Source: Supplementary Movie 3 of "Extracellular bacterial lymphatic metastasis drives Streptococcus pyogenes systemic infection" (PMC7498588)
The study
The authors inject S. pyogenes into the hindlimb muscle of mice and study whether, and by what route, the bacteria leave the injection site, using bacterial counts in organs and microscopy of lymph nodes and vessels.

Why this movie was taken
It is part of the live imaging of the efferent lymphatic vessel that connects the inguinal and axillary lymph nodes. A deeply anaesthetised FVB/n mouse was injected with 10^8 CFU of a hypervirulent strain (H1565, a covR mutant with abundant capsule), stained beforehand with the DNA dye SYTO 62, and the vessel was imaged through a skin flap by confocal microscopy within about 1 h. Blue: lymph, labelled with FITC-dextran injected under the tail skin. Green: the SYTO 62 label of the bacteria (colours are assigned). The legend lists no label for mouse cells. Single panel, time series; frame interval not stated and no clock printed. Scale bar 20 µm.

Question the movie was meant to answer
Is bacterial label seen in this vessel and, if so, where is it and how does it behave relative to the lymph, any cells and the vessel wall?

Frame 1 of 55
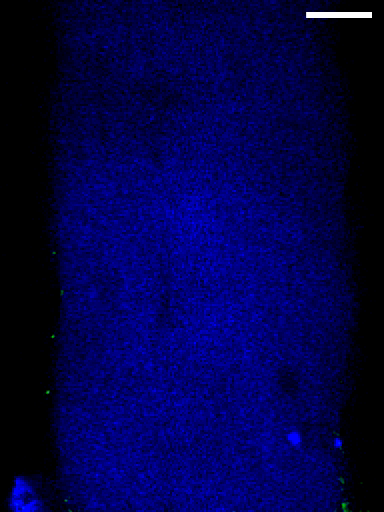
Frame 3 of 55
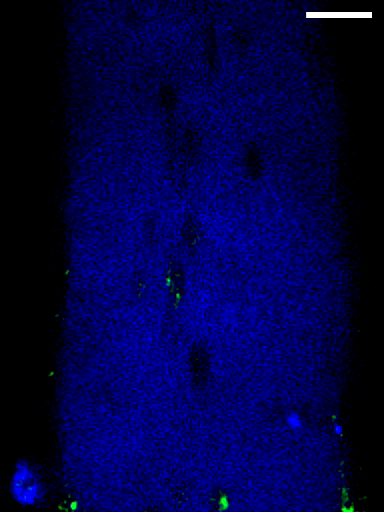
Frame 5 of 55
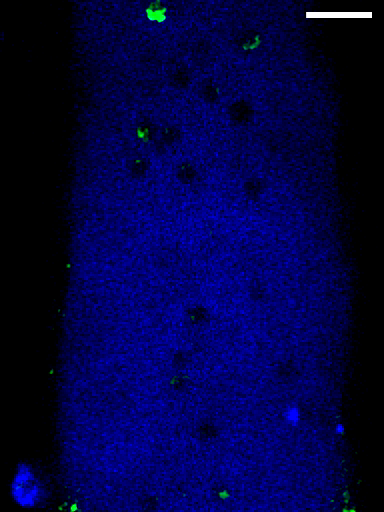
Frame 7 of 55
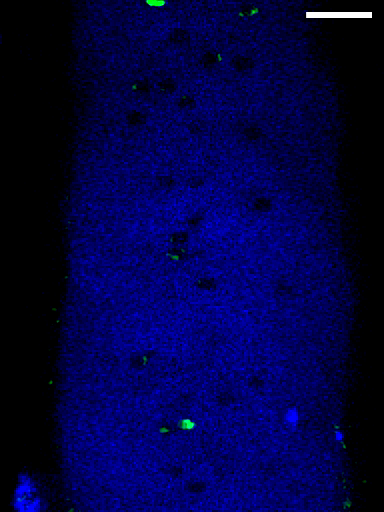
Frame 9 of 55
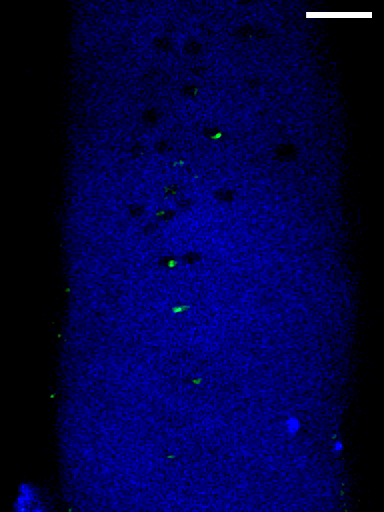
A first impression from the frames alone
The opening and closing sequences look like the same large flow-and-wall cycle. Frames 1-9 and 47-55 run in the same order. First the stream is nearly empty, then a few cells appear stretched along the vessel (frames 3 and 49). Next, rounder cells gather, mainly toward the far end (frames 5 and 51), and finally cells move away from the dextran-bright bodies, some flattened (frames 9 and 55). In both, the luminal dextran body shifts toward the far end by about 7 µm (frames 1-5) and about 12 µm (frames 45-51), then drifts back, and hidden lower-margin label comes into view. Cells known to move toward the bodies are stretched and cells known to move away are flattened, so frame 3 probably records an extra retrograde surge. Inference: a slow recurring event such as a contraction wave, a gasp under deep anaesthesia or a posture shift couples axial wall displacement to strong backflow. Smaller reversals within the movie lack the large wall shift, so there may be two kinds of backflow.

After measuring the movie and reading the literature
Repeating lymph surge-and-backflow cycle with vessel wall shift
Twice in this movie the wall of one mouse lymph vessel slides lengthwise by about 7-11 µm and returns while the lymph carrying bacteria-coated cells surges one way and then reverses; an ordinary pumping stroke is the likeliest cause, but a gasp or muscle twitch is not excluded.

What could not be tested comes first. There is no clock, respiration record or valve in view, and the one direct test for a contraction in Movie 3, repeated narrowing, succeeded in only 1 of 2 events. The cause is therefore inferred.

The resemblance itself is real. In 2 of 2 large wall shifts in this one vessel, a bright body on the right wall follows nearly the same lengthwise path, differing by 0.9 px RMS (0.3 µm) over about 18 px. The luminal body moves 7.0 and 10.5 µm. A body outside the wall moves too, so surrounding tissue takes part. Cell shapes repeat: stretched, round, flattened. Eight calm images with tracked cells confirm that stretched means moving down the image and flattened moving up. In the second event, the fully recorded one, a downward surge begins at frame 43, the wall shifts upward over 45-49, and it returns as flow reverses. Frame 49 thus looks like the end of the surge rather than an extra retrograde event, and no cue shows which way the axillary node lies.

Movie 1 offers a comparison. In 2 of 2 large events, fat on both sides closes in on the lymphatic, tissue shifts lengthwise, the lymphatic narrows by about 7-8% and slowly refills, and more cells appear in it. That suits a lymphatic contraction. But the lengthwise shift does not fade away from the lymphatic, the near wall of the vein moves too, and the shift peaks before the narrowing. A smaller third event narrows without a clear axial shift. Flow in Movie 1 could not be measured. I therefore put a pump stroke at about 50% and a gasp, deep breath or muscle twitch at about 35%. The authors did guard against breathing artefact.

The paper does not describe the cycle: Fig. 2, Supp. Fig. 3, Methods and legends cover where bacteria are carried or attached. The general phenomenon is known. Doppler OCT of mouse afferent lymphatics found pulses, with transient backflow in 5 of 37 pulsatile recordings, and axial strain through the pump cycle has been argued for. What is left as new is small: wall excursion and reversal seen together, twice, in one efferent vessel carrying bacteria-coated cells. Two kinds of backflow are not shown. Timed imaging with wall tracking, flow velocity and respiration would decide the cause.

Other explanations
1. Gasp, deep breath or skin-muscle twitch moving the flap and squeezing lymph, about 0.35. For: tissue outside the wall and focus move with it in Movie 3; wall traces are nearly identical; axial shift in Movie 1 is broad and precedes minimum width; the Methods add a dowel against 'breathing artifact'. Against: Movie 1 motion is not rigid but converges on the lymphatic from both sides and progresses down the field; slow refilling; in Movie 3 flow begins before the main wall shift. Not excluded.
2. Posture shift, drift or editing splice, about 0.1. Against: wall traces agree within 1 px RMS and return; the two sequences contain different cells.
3. Scan distortion only, about 0.05. Shape change is a scan effect, but it reports velocity and agrees with 8 tracked images.
4. Reader's added claims. 'Extra retrograde surge' at frame 3: not supported; no cue gives the direction of the axillary node, and frame 49 looks like the decelerating tail of the surge seen at 43-45 (frame 3 has no earlier record). 'Two kinds of backflow': not shown. One slow upward drift without a large wall shift (frames 28-32, about -95 px/image, wall shift under 3 px) is real, but one slow reversal does not make a second kind.

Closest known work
Nearest: PMC4932526 (opened by passages), Doppler OCT of mouse popliteal afferent lymphatics: 37 of 47 recordings pulsatile, 5 of 37 with transient backflow after or between pulses, mean pulse interval 19.8 s. Same: pulse then reversal. Differs: afferent vessel, no bacteria-coated cells; no axial wall shift in the passages read. Left as new: lengthwise wall excursion and flow reversal seen together, in one efferent vessel carrying bacteria-coated cells.
PMC7125298 (opened by passages): rat tail lymphatics; axial strain expected to vary over the pump cycle. Differs: stretch experiments, not flow with wall movement in vivo.
PMC5147819 (opened by passages): model and mouse diameter traces; similar contractions at irregular intervals. Differs: diameter only.
PMC7763507 (opened by passages): review; breathing-driven pumping and backflow through leaky valves.
PMC11837973 and PMC6650476: abstract starts only; ventilation-dependent lung lymph flow; open-at-rest valves allow some backflow.

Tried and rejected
Repeated narrowing in Movie 3, six bands, two thresholds: 1 of 2 events, against a contraction in view. Wall position versus cell shape: rho 0.12; change of position versus shape rho -0.66, but it rests on two autocorrelated events, so its p value is not used. Luminal body as flow indicator: rho 0.39, confounded by focus. Flow in Movie 1 by cross-correlation: failed, frames decorrelate; control passed. Lateral fall-off of axial shift from the lymphatic in Movie 1: not found, which weakens the pump reading. Dark-cell area in Movie 1 may be inflated by wall movement under the median subtraction. Whole-field registration of Movie 1 hid the non-rigid motion; strips showed it. Absolute speed and period: impossible without frame interval.

